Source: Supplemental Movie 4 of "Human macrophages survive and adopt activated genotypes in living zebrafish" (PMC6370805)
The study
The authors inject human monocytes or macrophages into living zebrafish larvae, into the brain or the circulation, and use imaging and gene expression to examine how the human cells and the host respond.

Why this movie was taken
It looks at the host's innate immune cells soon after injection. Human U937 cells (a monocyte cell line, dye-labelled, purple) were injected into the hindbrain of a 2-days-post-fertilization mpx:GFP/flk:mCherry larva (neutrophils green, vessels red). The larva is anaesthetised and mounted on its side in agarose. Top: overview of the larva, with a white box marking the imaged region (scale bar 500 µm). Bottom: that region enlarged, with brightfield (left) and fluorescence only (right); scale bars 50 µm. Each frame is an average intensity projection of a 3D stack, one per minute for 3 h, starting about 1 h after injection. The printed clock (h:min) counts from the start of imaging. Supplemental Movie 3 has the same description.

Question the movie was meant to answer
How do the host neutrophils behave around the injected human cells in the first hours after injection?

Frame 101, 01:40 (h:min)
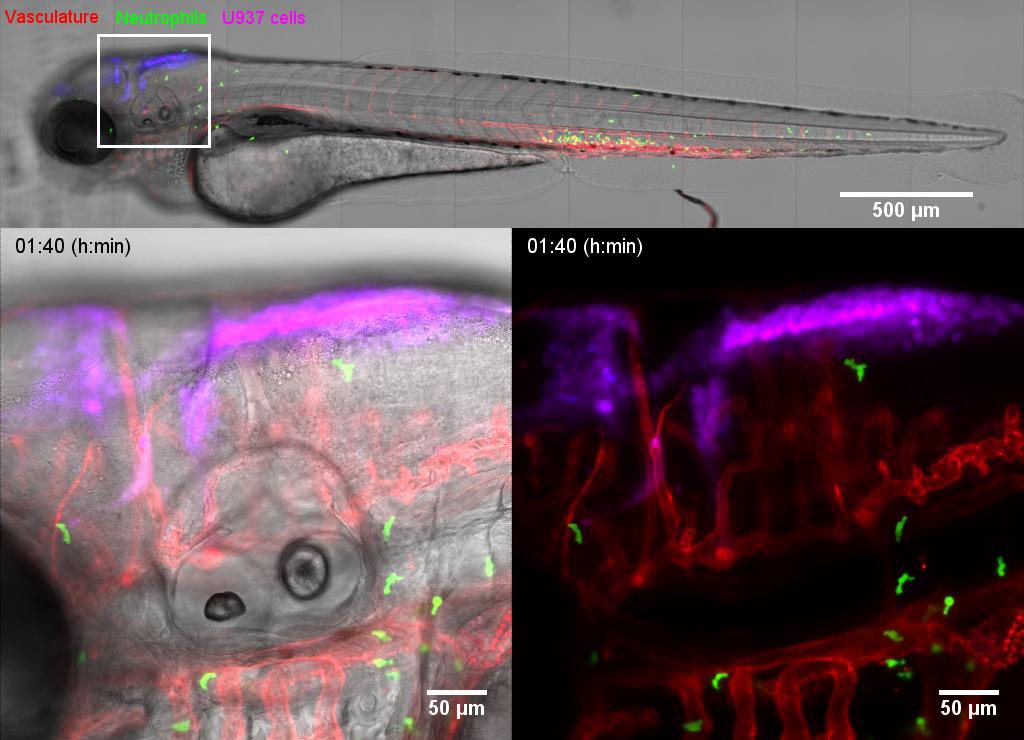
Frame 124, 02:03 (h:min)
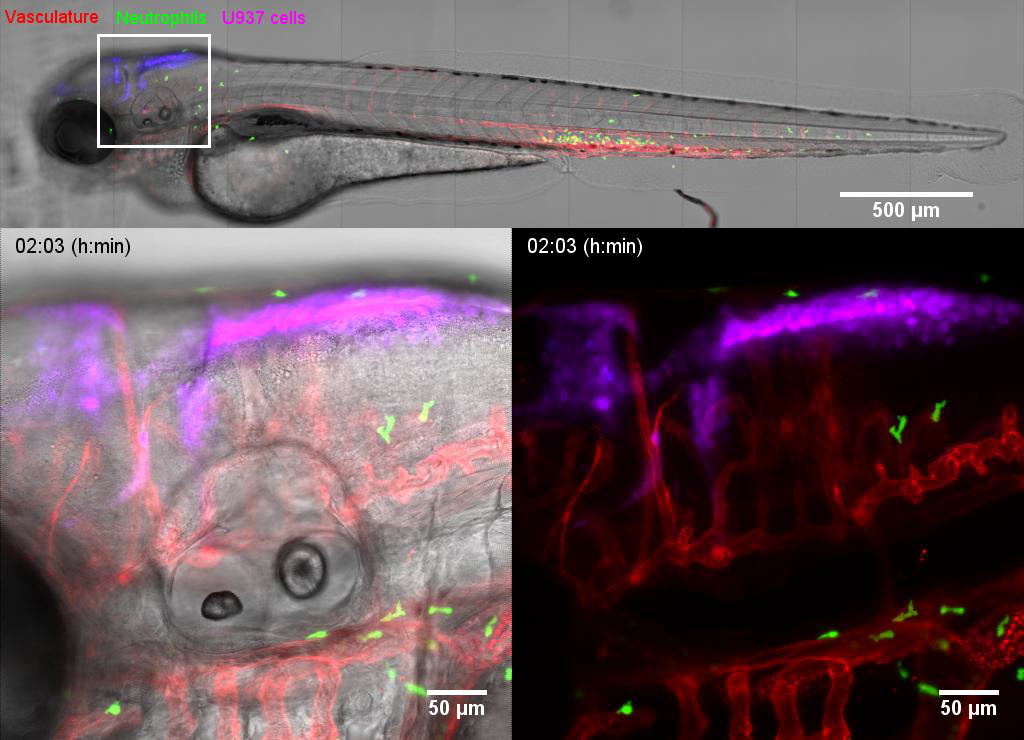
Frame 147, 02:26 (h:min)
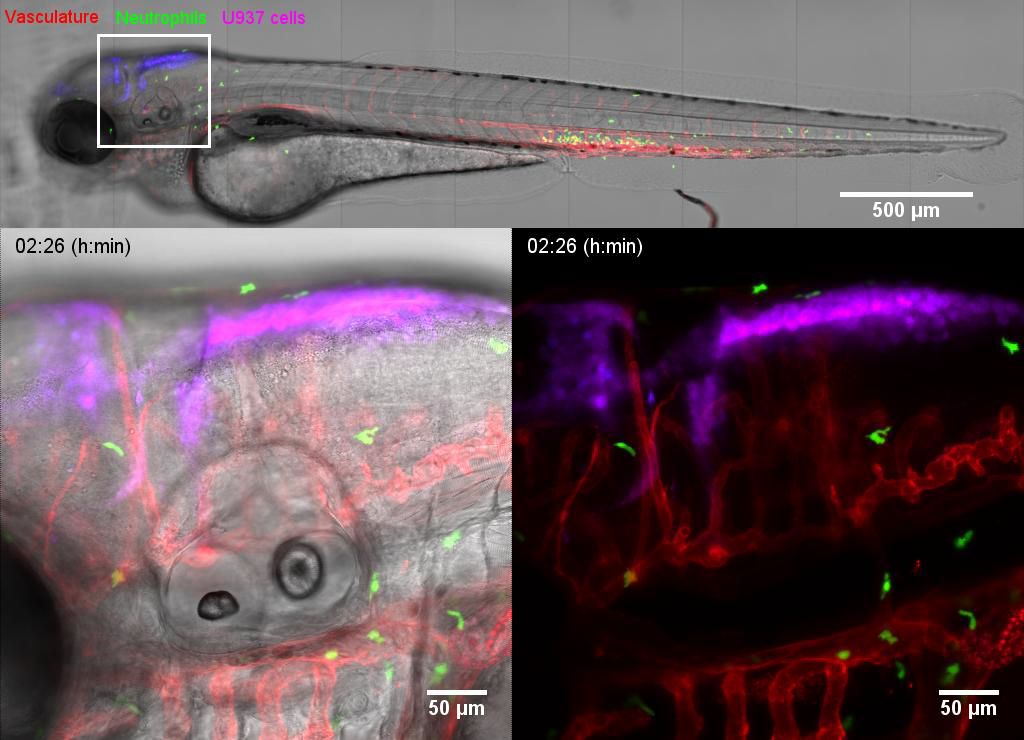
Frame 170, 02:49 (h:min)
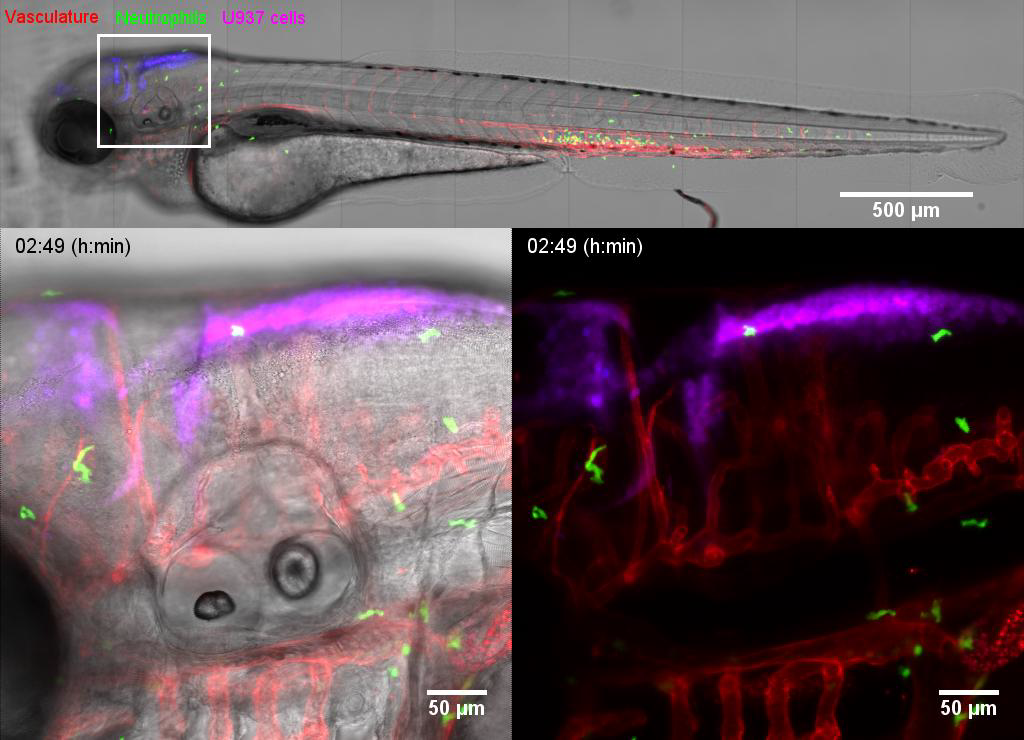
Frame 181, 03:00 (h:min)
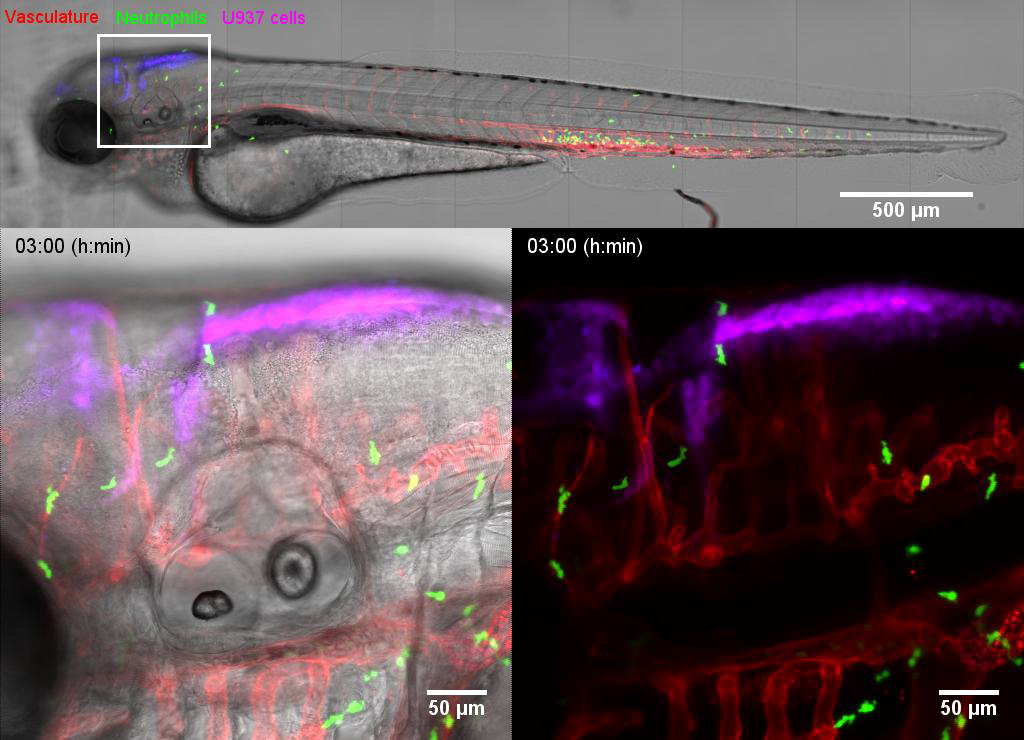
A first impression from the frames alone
A single dye-labelled cell leaves its spot and climbs along a vessel. Seen: a compact labelled body sits over the vessel through the early frames, then moves dorsally, is clearly higher by frames 134-145 and higher still at frame 181, while the main graft does not migrate. Inference: it may be a U937 cell moving along the vessel wall or in the perivascular space, or a host macrophage carrying dye. Either matters: the first would be dissemination, the second host uptake that the neutrophil label cannot report.

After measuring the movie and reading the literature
A dye-bearing cell creeps upward near brain vessels
In one zebrafish larva given human monocyte-line cells in the brain, one small dye-bearing body really does creep about 72 micrometres towards the top of the head while the graft stays put, but the movie cannot say whether it is a human cell or a fish macrophage that has taken up dye, and it does not faithfully follow a vessel.

What cannot be settled comes first. The movie has no macrophage reporter, human marker or depth, so the identity of the moving body is untested, and the claim that it follows a vessel did not pass its test.

What is seen is one body in one of two U937 movies. It forms an unbroken track through all 181 frames after registration to the vessels. It sinks until frame 66, then rises 72 µm by frame 181, in bursts: 27 µm in frames 129-140, a ten-minute halt, a short retreat and sidestep, and a last climb. Its mean speed is 0.96 µm/min. Fixed graft landmarks moved only 2.5-3.3 µm per axis after frame 83, although one shifted 14 µm over the whole movie, so the early small movements are less secure.

In frames 86-134 and 157-173 the body overlies a vessel, but in 135-151 and 174-181 it is 8-9 µm from any centreline. Nearly half its frames lie within 3 µm of a centreline, yet shifted and mirrored copies of the path do as well in 6-13% of trials. 'Near vessels' is fair; 'along a vessel' is not shown. It starts beside a bright wedge in the brightfield, perhaps a cleft or ventricular space at the midbrain-hindbrain boundary (anatomy inferred), so passive carriage is not excluded.

It shows no visible neutrophil green. A host macrophage carrying dye is slightly preferred: the body is 5-9 µm, it is bluer than the ventral graft column when late and off the vessel, and in Movie 5, without human cells, one bead-bearing body with little green moved 41 µm. The opposing results are nearly as strong. Its early off-vessel colour matches the graft, its colour tracks vessel distance (r = -0.75), and some graft lumps are as small and some rostral ones as blue. A motile U937 cell therefore remains almost equally likely; the paper's speeds for U937 cells and host macrophages are the same, 0.5-1 µm/min. Movie 3 showed none, but its graft hides the region.

The paper uses these movies for neutrophil clustering and shows brain-injected primary cells near vessels only as later stills. It leaves dye transfer open. Macrophage contact with grafted cells and label spread to host tissue are known from other xenografts. What is left as new is one unidentified cell's route: sound, but ordinary.

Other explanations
1. A motile U937 cell (about 40%). For: dye-positive; mean speed fits the paper's 0.5-1 µm/min for introduced monocytes, though the same range is given for zebrafish macrophages, so speed does not separate them; early colour matches the graft. Against: small; late off-vessel colour bluer than the ventral column; neighbouring graft landmarks are static.
2. A dead cell or fragment carried passively in a cleft or ventricular space at the midbrain-hindbrain boundary (about 13%). For: starts beside a brightfield wedge that narrows with time (anatomy inferred); vessel following is not significant. Against: ten-minute halt, reversal and sideways step. MSD exponent 1.2 does not decide it.
3. Drift or tracking artefact (under 2%): fixed landmarks and continuous kymograph.
4. Carried in blood: mean 1 µm/min and long off-vessel stretches speak against it.
5. A neutrophil: no visible GFP.

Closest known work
Nearest: PMC6370805 (opened; source): injected human cells disperse in the brain, lie near vessels, and U937 cells and host macrophages move at the same 0.5-1 µm/min. Left over: only this one body's stop-and-go route within about 1-4 h of injection, identity unknown.
PMC7411039 (passages opened): light-sheet time-lapse in zebrafish; injected breast cancer cells mostly adhere to vessels, about 30% invade tissue; a host cell encloses a tumour cell; macrophages co-localise with tumour cells at 1-3 dpi. Differs in cells, entry by circulation, and days rather than hours.
PMC10353338 (passages opened): DiI label extends beyond GFP-positive xenograft cells, likely transferred to host tissue. Different dye; no tracked carrier.
PMC6307908 (passages opened): search for engulfment terms returned only the labelling method; no matching result seen.

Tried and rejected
Vessel guidance: path randomisation not significant (p 0.063-0.126). Colour as identity test: weakened by r = -0.75 with vessel distance and by graft-like early values. Size as identity test: graft lumps of 7-8 µm exist. Speed: one range for both candidates. Drift: excluded by landmarks. Sliding bead row in Movie 5: likely debris. First Movie 5 track failed; the second included frames before the body appeared, so it was redone on frames 56-79. Automatic tracking of the dim second body outside about frames 84-130 was unreliable and is not used.

